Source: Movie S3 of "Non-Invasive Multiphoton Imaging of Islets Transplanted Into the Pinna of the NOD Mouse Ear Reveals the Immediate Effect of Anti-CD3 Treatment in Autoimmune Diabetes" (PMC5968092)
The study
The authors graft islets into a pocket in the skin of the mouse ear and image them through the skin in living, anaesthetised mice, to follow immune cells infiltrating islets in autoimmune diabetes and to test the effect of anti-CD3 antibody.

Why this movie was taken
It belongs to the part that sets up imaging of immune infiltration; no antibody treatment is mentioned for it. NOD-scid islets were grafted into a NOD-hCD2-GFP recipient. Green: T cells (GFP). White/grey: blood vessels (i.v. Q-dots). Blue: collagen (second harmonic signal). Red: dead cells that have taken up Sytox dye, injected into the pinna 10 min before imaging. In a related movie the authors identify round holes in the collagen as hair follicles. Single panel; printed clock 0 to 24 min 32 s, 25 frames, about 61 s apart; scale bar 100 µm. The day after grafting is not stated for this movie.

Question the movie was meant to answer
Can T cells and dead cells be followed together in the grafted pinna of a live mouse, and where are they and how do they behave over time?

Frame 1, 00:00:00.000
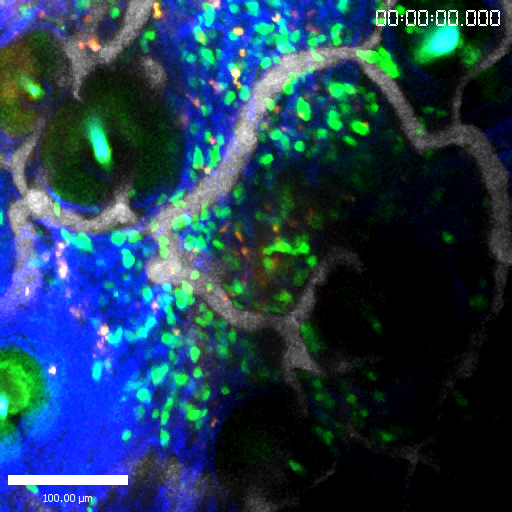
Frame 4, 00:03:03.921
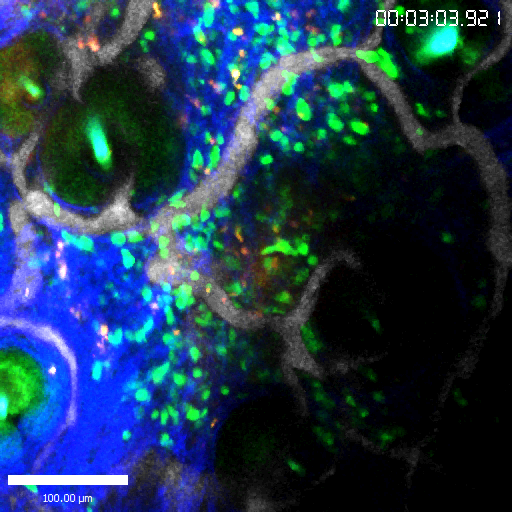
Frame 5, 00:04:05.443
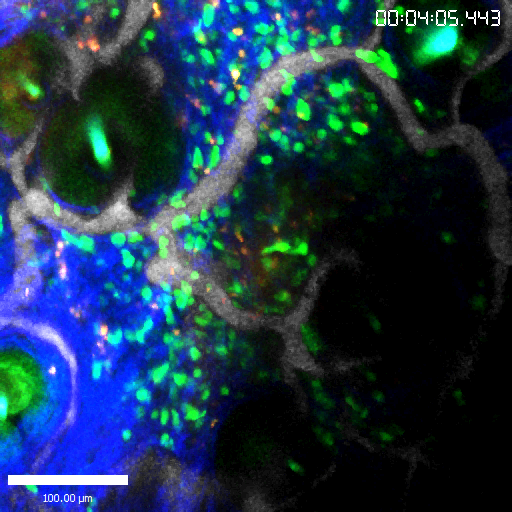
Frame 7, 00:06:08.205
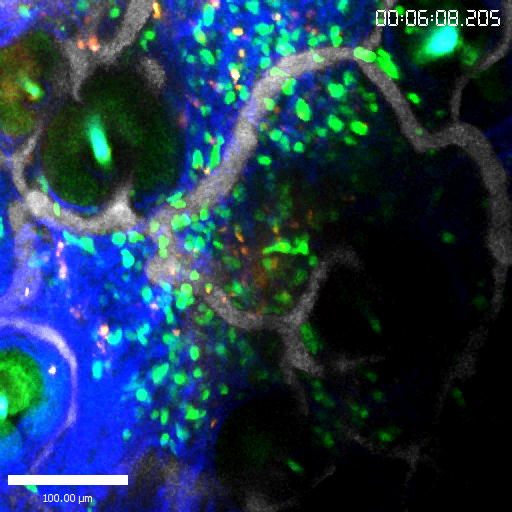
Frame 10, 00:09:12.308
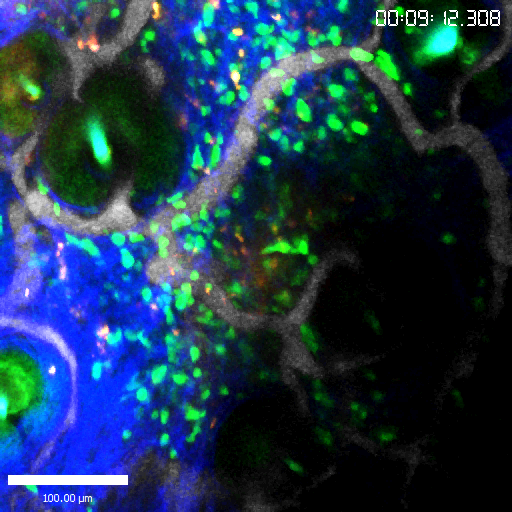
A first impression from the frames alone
A dead-cell cluster seems to change from compact lumps to a spiky, star-like shape while its T-cell neighbour stays. Seen: early on, the cluster is a compact bright lump with weaker pieces below. From about frame 17 it looks broader, more jagged and star-like, and its yellowish part weakens. The adjoining T cell stays GFP-bright and in contact. The notes treated these bodies as fixed, but only their position is fixed. Inference: dead-cell chromatin may be spreading or fragmenting, or an unlabelled branched phagocyte may be taking up the debris. The lost yellowish part could be residual GFP leaking from a dead T cell.

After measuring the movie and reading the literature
A dead-cell clump sprouts a side arm
In a live mouse ear, one clump of dead-cell dye changed from a round blob to a branched shape about 8 to 16 minutes into the movie while its bright T-cell neighbour stayed put; other clumps changed outline too, most without a T cell passing, and the cause cannot be told from this movie.

Depth, a true dye budget and the identity of unlabelled cells cannot be tested here, so the cause stays open.

What is seen is one cluster. Its upper lump is compact for the first eight minutes, then grows an arm to the left: red beside it is flat at 38.5 (SD 1.3) in frames 1-8, climbs to 93 by frame 13 and averages 112 over frames 16-25. The lump widens from 10-13 to 16 pixels, and its left edge moves out about 2.5 um at four of four thresholds after drift correction. Sideways drift is under one pixel at that time, and three compact dead bodies keep their shape. It is not unique: 3 of 17 dead bodies show an outward rise at the rim by frames 14-18, and 4 of 17 by the end.

Details need correcting. The change starts at frame 9, not 17. 'Star-like' is mostly one arm; measured jaggedness hardly changes. Fading yellow is weak evidence for leaking GFP, since 44 of 49 core pixels are red-clipped at first and unsaturated green falls only 5-20%, much as in other clusters. The notched T cell stays bright and beside the cluster, but nothing links it to the change.

The first reader missed a faint green cell that moves down the left flank, sits at the future arm site in frames 5-9 and fades there as red rises; a faint green object then lies 5-7 pixels below until frame 24. That suggested a T cell shifting the debris. A count over all 17 bodies speaks against it as a general cause: 1 of 4 rising patches (1 of 6 late) had such a passage, and 1 of 2 passages left no rise. I keep it only as a coincidence in one cluster.

Sideways rearrangement of dead material by an unknown mover remains my leading reading (0.4). Against it, red in the window rises about 19%, and dead bodies elsewhere brighten or dim in opposite directions while vessels dim and collagen texture changes, so depth change or uneven dye access is not excluded. A phagocyte, chromatin spreading, or death of the faint cell also remain possible.

The paper uses Sytox only to show that death can be monitored; passages read, Figures 2 and 3 and the supplement show no such measurement. Moving and captured dead-cell fragments are known from germinal centres (PMC7614509). No other movie has Sytox. This is a modest, unexplained case of a known kind.

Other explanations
1. Depth drift or uneven Sytox access exposing another part of an unchanged cluster (about 0.25). For: opposite changes by region (261,60 lower lump falls 59%, 43,88 rises 56%); vessel red falls about 20-40%; collagen texture correlation falls to 0.68 by frame 25. Against: compact bodies at (370,52), (32,239), (54,240) stay constant; the main change is in frames 9-13, when texture correlation is about 0.9 and XY drift under 1 px. Not excluded.
2. Unlabelled phagocyte taking up or pulling debris (about 0.2, overlapping the lead). For: one-sided arm over minutes; needs no T cell, so fits the rises without passage. Against: no marker, nothing phagocyte-like seen, debris not carried off.
3. Death of the faint T cell on contact, GFP lost as Sytox is gained (about 0.1). For: green falls as red rises there, and window red rises about 19%. Against: arm is continuous with the old lump and advances from it; a faint green object persists next door to frame 24.
4. Passive chromatin spreading or trap-like release (about 0.12). For: core red falls 250 to 186 as the lump widens; a right-hand rim rise appears later. Against: early growth is one-sided and slows after about 8 min; lower lumps do not visibly spread.
5. Display saturation alone: can explain much of the yellow loss, not the arm, whose patch is mostly unsaturated.

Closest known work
PMC7614509 (opened at passages) is nearest: intravital imaging of germinal centres shows apoptotic B cells fragmenting, fragments moving, and stationary macrophages extending processes to chase and capture them. Same: dead-cell material changes place and form over minutes in live mouse tissue. Differs: lymph node, labelled macrophages, many events; here an ear graft, no phagocyte label, one cluster studied, material stays attached. What is left as new: only the site and this one instance.
PMC6138659 (opened at passages): chromatin swelling in NETosis in vitro over tens of minutes, isomorphic; here early growth is one-sided and the source is already Sytox-positive.
PMC6962235 (opened at passages): review of necrotic-debris phagocytosis; background.
PMC5938291 (opened at passages): islet macrophages extend and retract filopodia in explanted non-diabetic islets; makes an unlabelled phagocyte plausible, no dead-cell dye.
PMC4490561 (abstract only): beaded protrusions of dying monocytes that exclude nuclear contents; poor match to a DNA dye.
Title/abstract searches, used up, found no paper on a passing T cell reshaping dead-cell debris in an islet graft; this cannot prove absence.

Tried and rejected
XY drift as cause (rejected: under 1 px during the change). GFP leakage as cause of yellow loss (not supported: red clipping; small unsaturated G fall, similar in other clusters). General spreading of the cluster (solidity flat). T-cell passage as a general cause (came out against: 1 of 4 or 1 of 6 rising patches, and 1 of 2 passages without a rise). A first version without drift correction gave 2 of 9 rising patches with passage, one body entered twice; late downward drift inflates its lower-rim rises, so a check replaces it. Passage and rise thresholds (30 and 35 grey levels) were chosen after seeing the target. Same change in all Sytox bodies (no: 13-14 of 17 show no rim rise). Sudden lighting of a capillary loop at frame 4 (red 13 to 121): five frames before the shape change, no comparable jump noticed elsewhere; probably local perfusion, not pursued. S2 and S5 as autofluorescence controls: weak, their red is vessel signal.

